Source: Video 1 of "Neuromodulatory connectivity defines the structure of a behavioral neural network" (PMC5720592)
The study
The authors genetically target neurons that carry receptors for the hormones ETH, Bursicon and CCAP in Drosophila melanogaster. They silence, activate or image these neurons to see what each group does in pupal ecdysis, the behavior by which the animal sheds its old cuticle at the pupal stage.

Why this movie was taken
It is a reference recording of the behavior, shown before any manipulation is described. One animal is seen inside its puparium (the pupal case). The genotype is not stated for this movie. By the general methods, animals are picked just before pupal ecdysis, about 12 h after puparium formation; the puparium is coated with halocarbon oil and water to make it more transparent, and filmed from the ventral side with a camcorder on a stereomicroscope. This is ordinary light imaging, with no fluorescent marker. Single panel; playback is 20 times real speed. No clock or scale bar is visible in the frames supplied. The authors overlay text labels on parts of the movie.

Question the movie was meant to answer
What body movements does the animal make during pupal ecdysis, and do they change over time?

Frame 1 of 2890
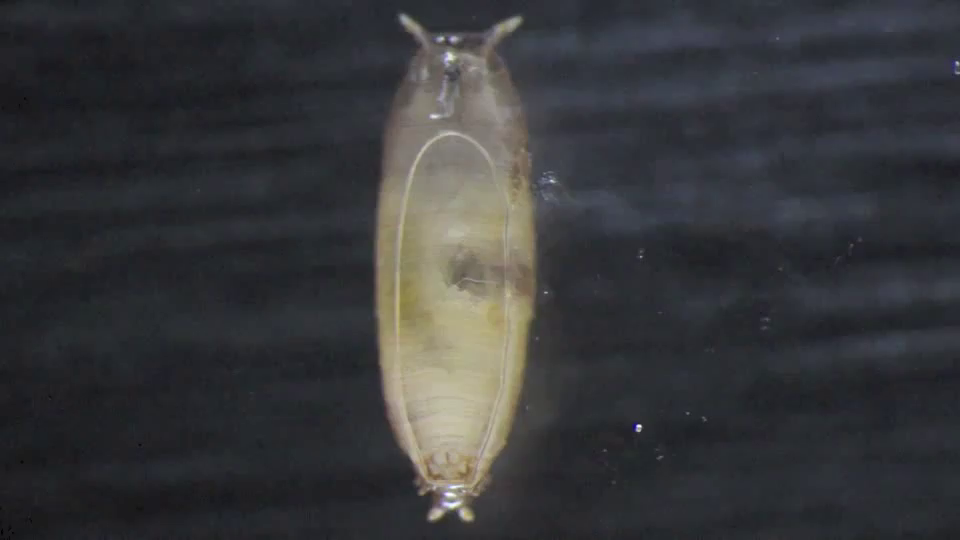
The system is a fly changing body form inside its last larval skin, now hardened as the puparium. The larval spiracles still project from both ends, and the dark larval mouthparts lie near the front. Within this case, the animal must cast off old cuticular linings, push out its head, and extend its wings and legs. Body-wall muscles supply the force by contracting against blood and, probably, trapped gas.

From other work, ETH from the Inka cells on the tracheae starts the sequence by acting on receptor-bearing neurons, including those that release CCAP and Bursicon. These in turn act on neurons carrying their own receptors, and motor neurons drive successive abdominal movements. This unmanipulated recording establishes which movements occur and in what order, as a baseline for silencing and activation.

The animal appears to be still before head eversion: no everted head or extended appendages can be made out at the front. The darker mid-body patch is probably the gas bubble that forms inside the body before pupal ecdysis; in blow flies it must leave the body before the head everts (PMC5319339). The pale arched line is probably the edge or reflection of the oil and water film on the case, not anatomy. One frame cannot show whether ETH has been released or contractions have begun.

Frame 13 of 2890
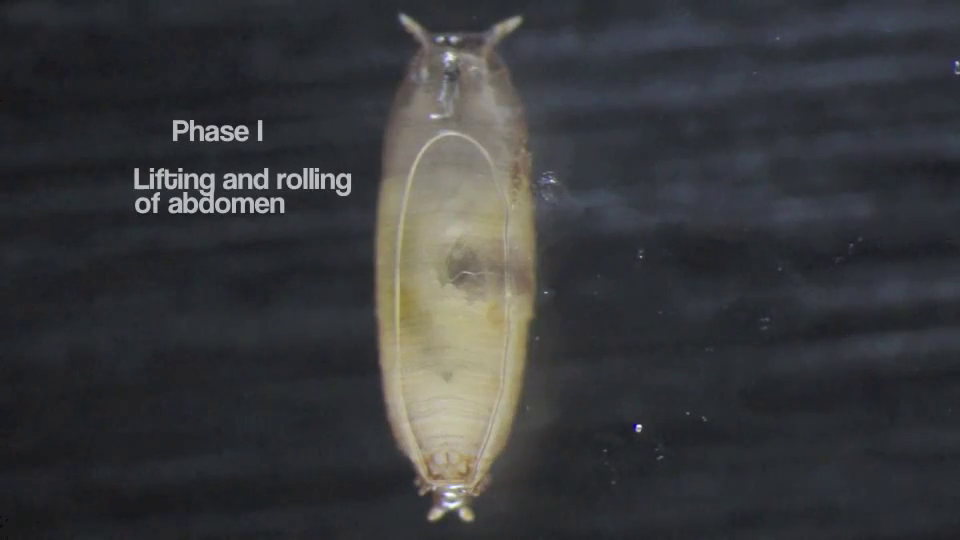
The abdomen is probably beginning its first gentle movements inside a puparium that stays fixed. Small dark marks in the rear half of the abdomen shift, with one compact spot becoming distinct there, and the dark mid-body patch and the fine line crossing it change outline slightly. Segmental body-wall muscles could cause this by pushing blood, loose tissue or gas around, though gut movement would look similar. The shifts are too small to reveal a direction or rhythm.

The authors label this Phase I, lifting and rolling of the abdomen, but neither a clear lift nor a full roll is visible yet. In other work, small uncoordinated twitches precede the first organized lifts (PMC8331185), and ETH triggers this early phase through neurons carrying its receptor before head eversion.

The head end is unchanged, with the larval mouthparts still in place. The pale arch stays put while the contents shift, as expected of the wet film on the case.

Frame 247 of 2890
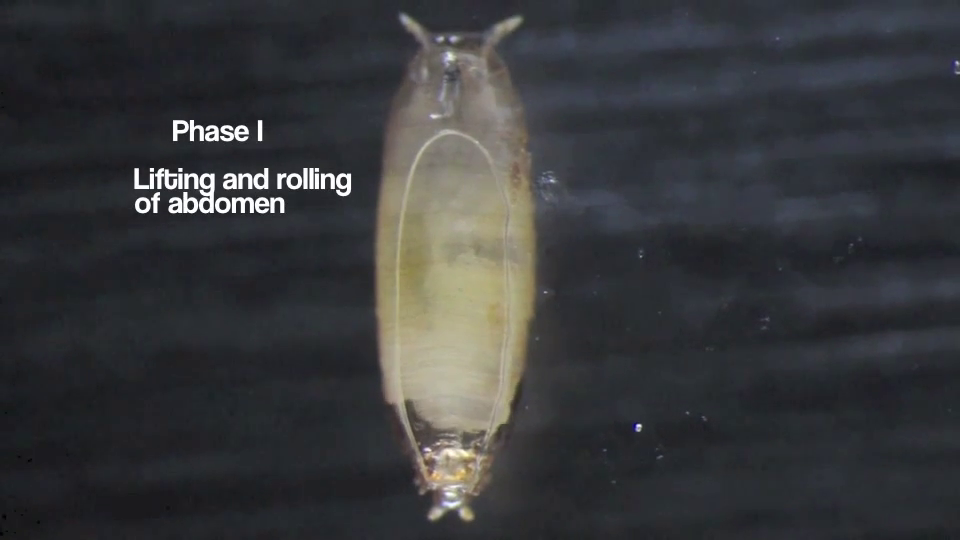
The abdomen is now pulling away from the back of the puparium, the first clear displacement of the animal. Early in the interval its rear stays against the case while the dark mid-body patch is already shrinking. A gap then opens at both rear corners just ahead of the posterior spiracles and widens steadily as the abdomen's hind margin retreats forward. Segmental muscles are probably shortening and lifting the posterior segments; in other work this lift is a bilateral compaction of those segments (PMC8331185).

The mid-body patch loses nearly all its dark area as the gap grows, which favors a gas bubble leaving the body over gut contents. In other work, translocation of this bubble belongs to the same early phase (PMC4581697). The gas's route cannot be seen here, and the vacated space could also hold fluid.

By the end the gap is wider on one flank than on the other, a first hint of unequal left and right contraction. The head end is unchanged, and the pale lines cross the empty space without moving, so they are not the animal's edge.

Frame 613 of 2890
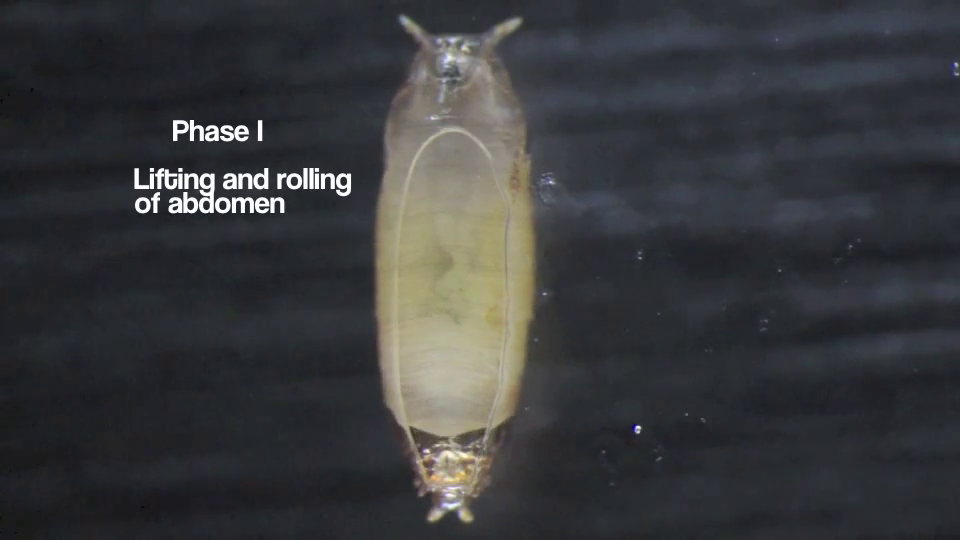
The abdomen is now working from side to side, clear evidence for the rolling part of Phase I. About a third of the way in, one hind flank pulls far forward and holds there, opening a deep gap on that side; later the opposite flank leads, and between these the hind margin levels into a shallow point. Unequal contraction of left and right segmental muscles would do this. In other work these alternating contractions run forward along the body wall and probably help break up the old tracheal linings (PMC8331185).

The abdominal contents shift too. The remaining dark patch slides to one flank and fades, while a greenish mark, probably gut contents, comes closer to the midline. Rotation of the body or internal sloshing could explain both.

Late in the interval clear space appears at the very front of the case and then around the larval mouthparts, as the animal's front edge comes away from the wall. The mouthparts themselves stay in place. The rear gap becomes smaller over the same period, so gas or fluid has probably begun to move forward and the body to settle back. No head has everted.

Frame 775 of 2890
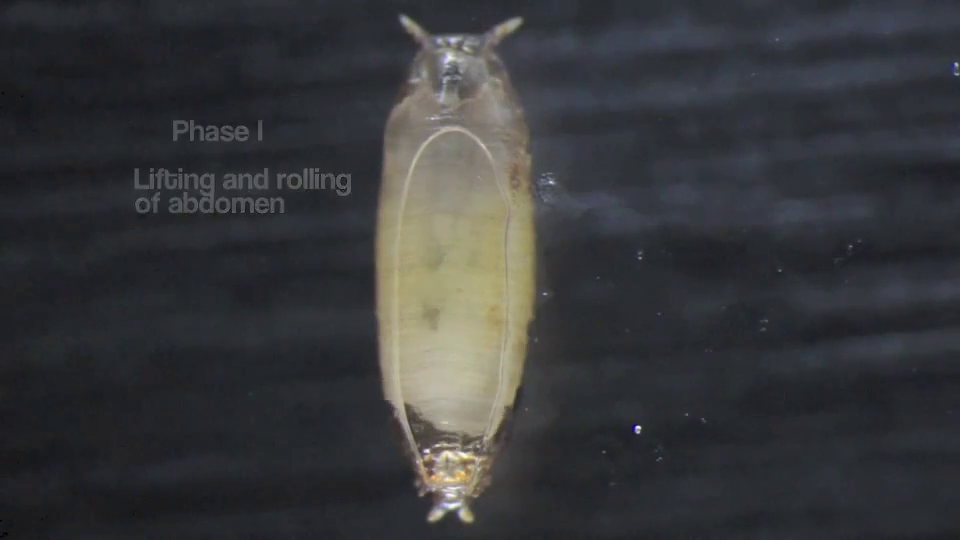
The abdomen is still rolling in Phase I, and at both ends the body is settling backward within the case. The hind margin changes repeatedly between a shallow point and a tilted or rounded edge, and for much of the interval it comes back toward the rear wall. Near the end, one flank pulls well forward and the gap behind it widens again. The greenish marks, probably gut contents, also shift toward that flank. Stronger segmental muscle contraction on that side, with some body rotation, would explain both.

At the front, the animal's edge becomes a distinct notched margin and retreats from the mouthparts, leaving a wider clear space around them. The mouthparts hold their place and seem to change length only as this margin covers and uncovers them. Space is therefore opening ahead of the animal before swinging begins, probably because gas has moved forward around the body. In blow flies, muscular contractions likewise help move the gas to the front (PMC5319339). No head has everted.

The fading Phase I label suggests a transition is near. In other work, the next phase brings CCAP-dependent contractions that drive head eversion, but these cannot be identified yet.

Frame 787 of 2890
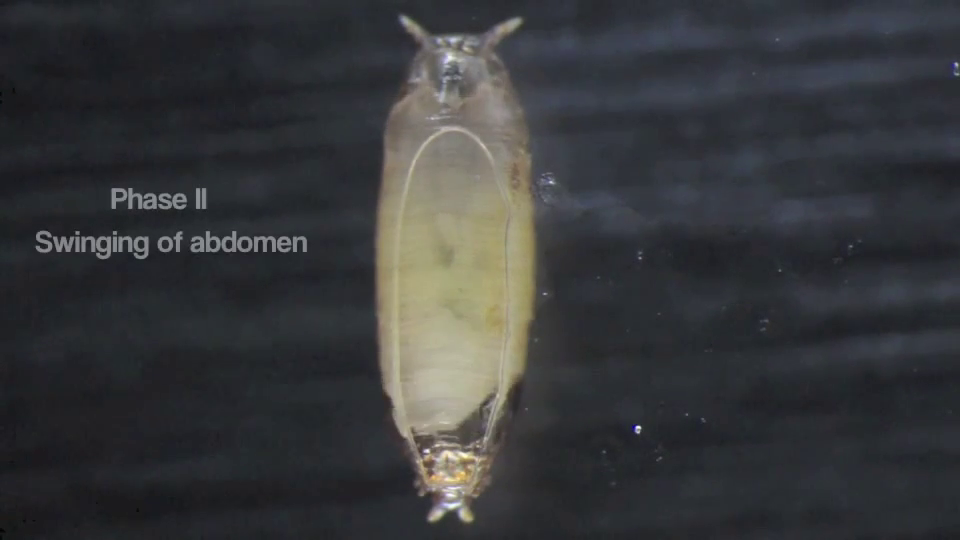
The abdomen has switched to swinging, which the authors label Phase II. Its hind tip first sweeps fully to one flank as the opposite side draws well forward, then reverses within a few frames, so the gap behind the animal changes sides. At 20 times real speed, one reversal probably takes several seconds. Segmental muscles on one side are probably shortening while the other side relaxes, then exchanging roles. The one-sided lift that I assigned to Phase I now looks like the start of this first swing.

The greenish gut marks move toward the newly shortened flank, opposite to the tip, as they did in the previous lift. This repeated coupling fits bending with some body rotation, although displaced fluid could contribute.

In other work, ETH-activated CCAP neurons release CCAP and Bursicon around this transition, engaging downstream swing circuits. These movements help drive head eversion and shedding of the old cuticle, but the head end is still essentially unchanged here.

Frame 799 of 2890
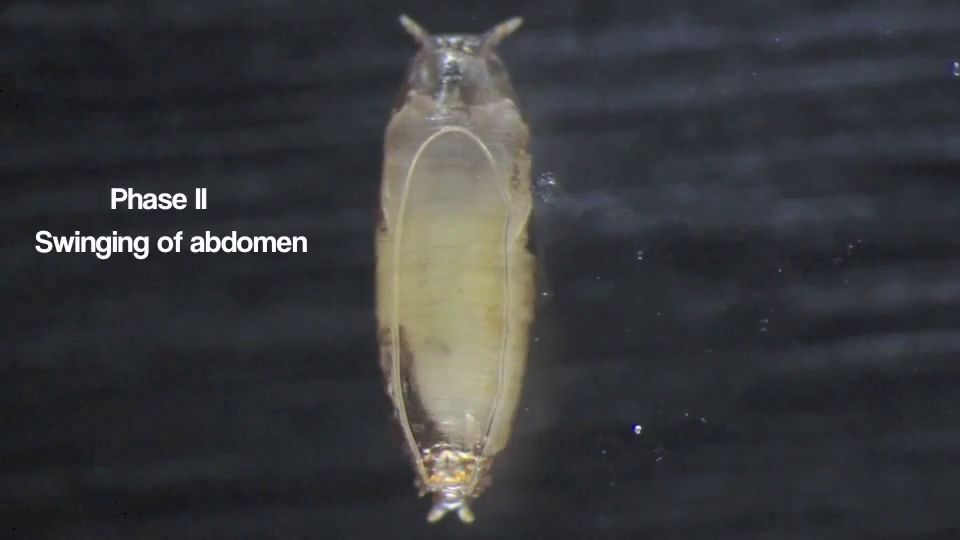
The abdomen completes another swing, and its effects now reach farther forward along the body. The exchange of sides repeats: the hind tip first stays pressed to one side as the opposite gap deepens, then crosses within a few frames, and the newly freed flank keeps drawing inward. Alternating shortening of left and right segmental muscles remains the best explanation. The rear gut mark drifts backward and slightly toward the shortened flank, so the contents are pushed along as well as sideways.

Dark, ragged spaces now appear along both flanks, and an indentation forms on each side at the hind edge of a smooth bulge, perhaps a wing pad or the thorax–abdomen border. The body is probably peeling from the puparium, with gas slipping forward between them and adding to the space that had already opened at the front in Phase I.

The body's front margin flattens and becomes more ragged beside the larval mouthparts, so the head end is changing, but no head has everted.

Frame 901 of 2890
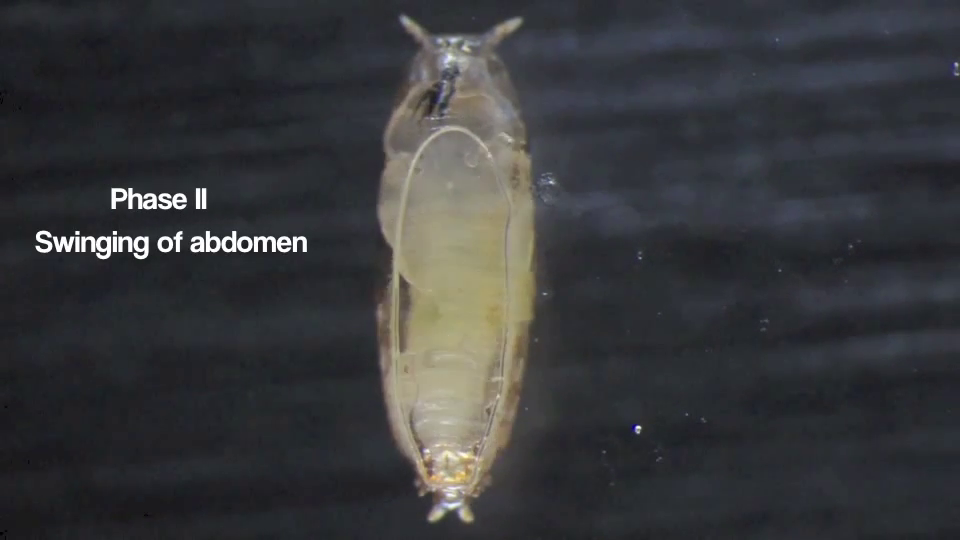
The head everts, driven by a burst of rapid swings. The bend changes sides about every 10 frames, roughly 7 s if playback is 30 frames per second. The body's front margin first draws back, leaving the mouthparts standing alone in clear space. Then, between frames 826 and 831, the mouthparts flip to a dark, oblique position and a rounded, translucent head fills the space beside and behind them. This comes some 50 frames after swinging began, about half a minute; other work gives one to two minutes (PMC4581697). In that work, each swing squeezes blood forward against the case and raises pressure at the front (PMC8331185), which fits an eversion this sudden.

After eversion the bend changes sides less often, every 15–20 frames, and spaces still open on alternating flanks. The mouthparts stay where they were cast instead of returning with the swings.

A smooth lobe along each flank, probably a wing pad, is already showing before the head emerges. It ends farther back afterward, but the whole thorax has shifted backward too, so extension and displacement cannot be separated here. The rear of the case is now largely filled by pale, cross-wrinkled material, probably abdominal segments pushed into it.

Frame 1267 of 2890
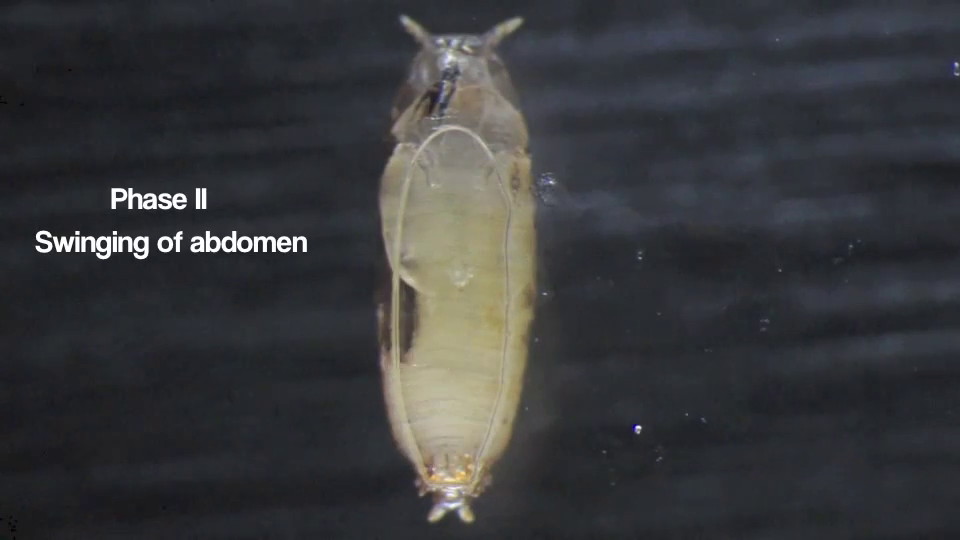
The abdomen keeps swinging after head eversion, but much more slowly. The bend changes sides every 15–20 frames at first and about every 45 frames by the end, roughly half a minute in real time if playback is 30 frames per second. A dark space opens deep at the rear of one flank, closes, and opens on the other, with side exchanges continuing. In other work, swings likewise start fast and slow after eversion (PMC8331185). At times the spaces lie on opposite flanks at different levels, as a body bending in a wave would produce.

The mouthparts stay in their cast-off position, so the eversion is lasting. The wing pads repeatedly lift clear of the abdomen, exposing curved tips and thin folds. Late in the interval, bright knobbed outlines surface on the midline between the pads, probably the leg tips. At the same moment a wrinkled edge extends behind them and bright creases pass back toward the tail within some 20 frames. That could be the legs' own outline, loose old cuticle, or a contraction passing rearward beneath them.

Continued swinging also has a second function in other work: it extrudes the old tracheal linings (PMC8331185), which cannot be made out here.

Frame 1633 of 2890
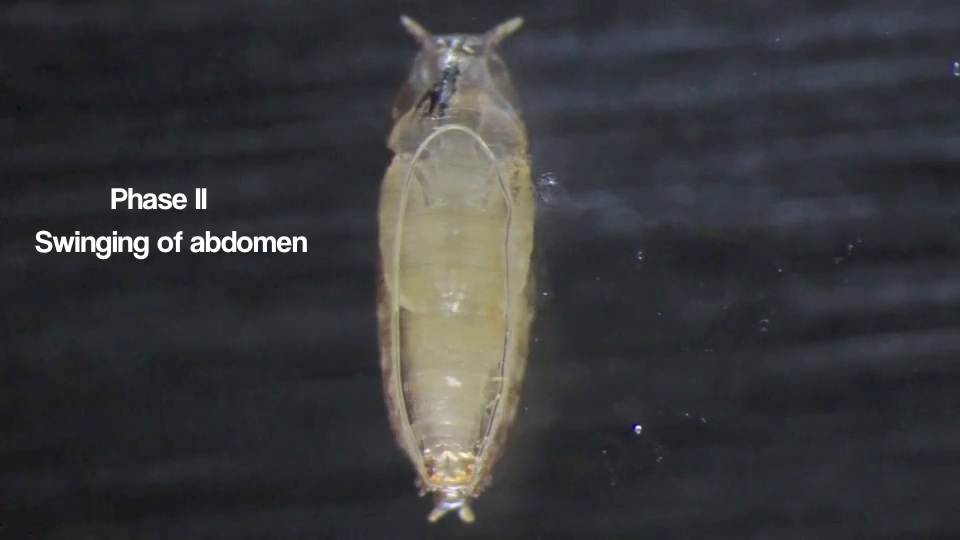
The abdomen is still swinging from side to side in a steady alternation. The deep rear space opens on one flank and then the other every 40–55 frames, about half a minute per swing if playback is 30 frames per second, and a full left–right cycle takes about 100 frames. Moments with spaces on both flanks fall between these bends, when the body is passing through a straighter, slimmer shape. Left and right segmental muscles are therefore probably still taking turns. The bend toward one side weakens somewhat, while the other stays strong.

The cross-wrinkles deepen when the hind body fills the case and weaken when it narrows. This favors body segments being compressed and stretched, although loose old cuticle could fold the same way.

The smooth lobes show at times as a matched pair of wing pads, with bright leg tips on the midline between them. The leg tips settle somewhat farther back, but the thorax shifts back as well, so only part of this can be true extension. The cast mouthparts stay put, and the animal holds its everted form.

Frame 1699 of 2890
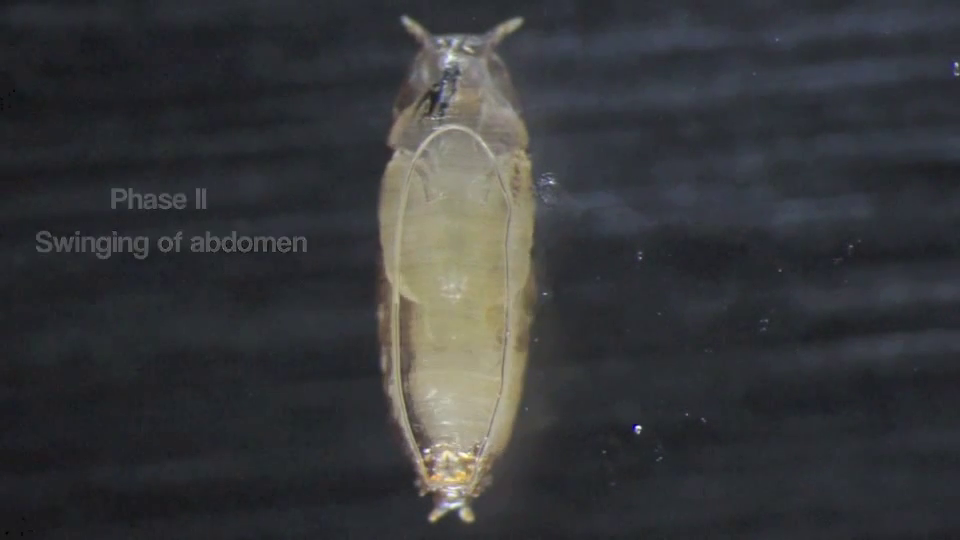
The abdomen is still swinging, and its swings now come quickly. A dark space opens at the rear of one flank, then on the other, and repeats this, giving four alternating bends at intervals of only 15–20 frames, about 10–13 s each if playback is 30 frames per second, against half a minute before. By the end the space runs from the wing pad almost to the tail on one flank, while the opposite hind flank lies closer to the case. Left and right segmental muscles are still most likely taking turns, so the rhythm has quickened without becoming symmetrical.

The wing pads are alternately covered and uncovered by these movements, with no clear gain in reach, and the cast mouthparts stay put.

The fading Phase II label suggests that the authors place a transition here. In other work, the next phase mixes alternating contractions with backward-running ones and later becomes mainly bilateral, helping to elongate the legs and wings (PMC8331185). The hind body narrows and its wrinkles change, but no sustained lengthwise rhythm is clear yet.

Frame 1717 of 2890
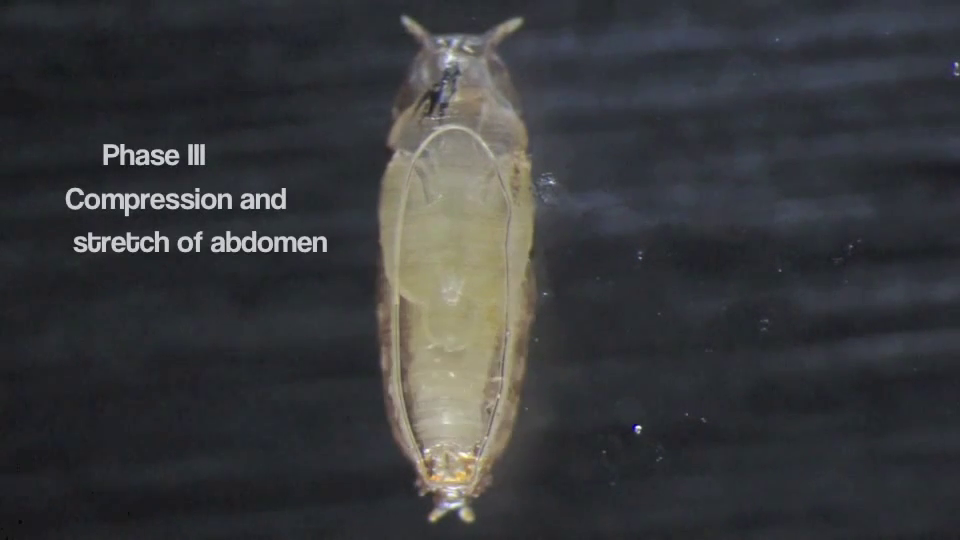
The abdomen is coming out of a one-sided bend into a more symmetrical posture, and the authors' label now changes to Phase III, compression and stretch. The hind body first stays bent, with the space open along one flank. It then straightens, both wing pads stand clear for a moment, and a new space opens beside the opposite hind flank. The abdomen ends nearly centered and slimmer, with regular cross-wrinkles just ahead of the tail.

Left and right segmental muscles are probably now contracting more nearly together, which would shorten or lengthen the body rather than bend it. However, only seconds of real time have passed, and an ordinary mid-swing moment would look much the same, so no compression–stretch cycle is established yet.

Faint rounded edges sharpen on the midline behind the wing pads. They are probably leg tips lying over the abdomen, made clearer by its change in shape; the pads themselves gain no reach. In other work, this final phase still contains left–right alternation at first (PMC8331185).

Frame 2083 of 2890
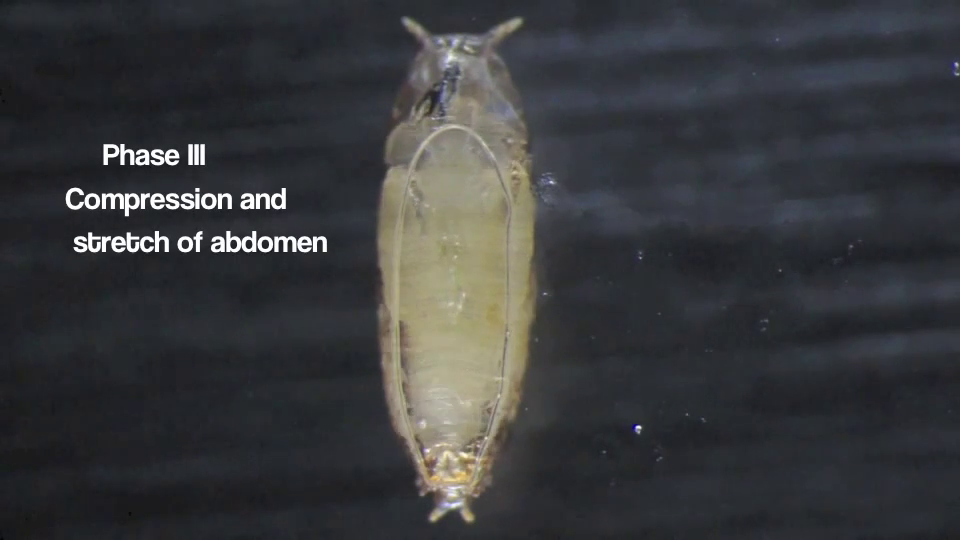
The abdomen now changes mainly in breadth and length, the best support so far for the labelled Phase III, though one-sided bending has not stopped. The spaces beside the two hind flanks open and close largely together, about every 50 frames, or half a minute if playback is 30 frames per second; during Phase II they were nearly independent or opposed. Left and right segmental muscles contracting together would compress the abdomen, and their relaxation would let blood pressure stretch it. The larger space stays mostly on one flank, but part-way through, and again at the end, it appears briefly at the rear of the other, so some swinging persists. That mixture fits other work on early Phase III (PMC8331185).

Shortly before the end, the thorax jerks backward within a few frames, leaving a clearer space behind the head region, and only partly returns. The whole body has probably compacted toward the rear.

The wing pads' tips lift clear repeatedly, sometimes both together, and flatten again without lasting extension. Twice in quick succession, parallel rows of bright marks run backward between the pads, strengthening the reading of legs over the abdomen. The cast mouthparts stay put. In other work, this phase elongates the legs.

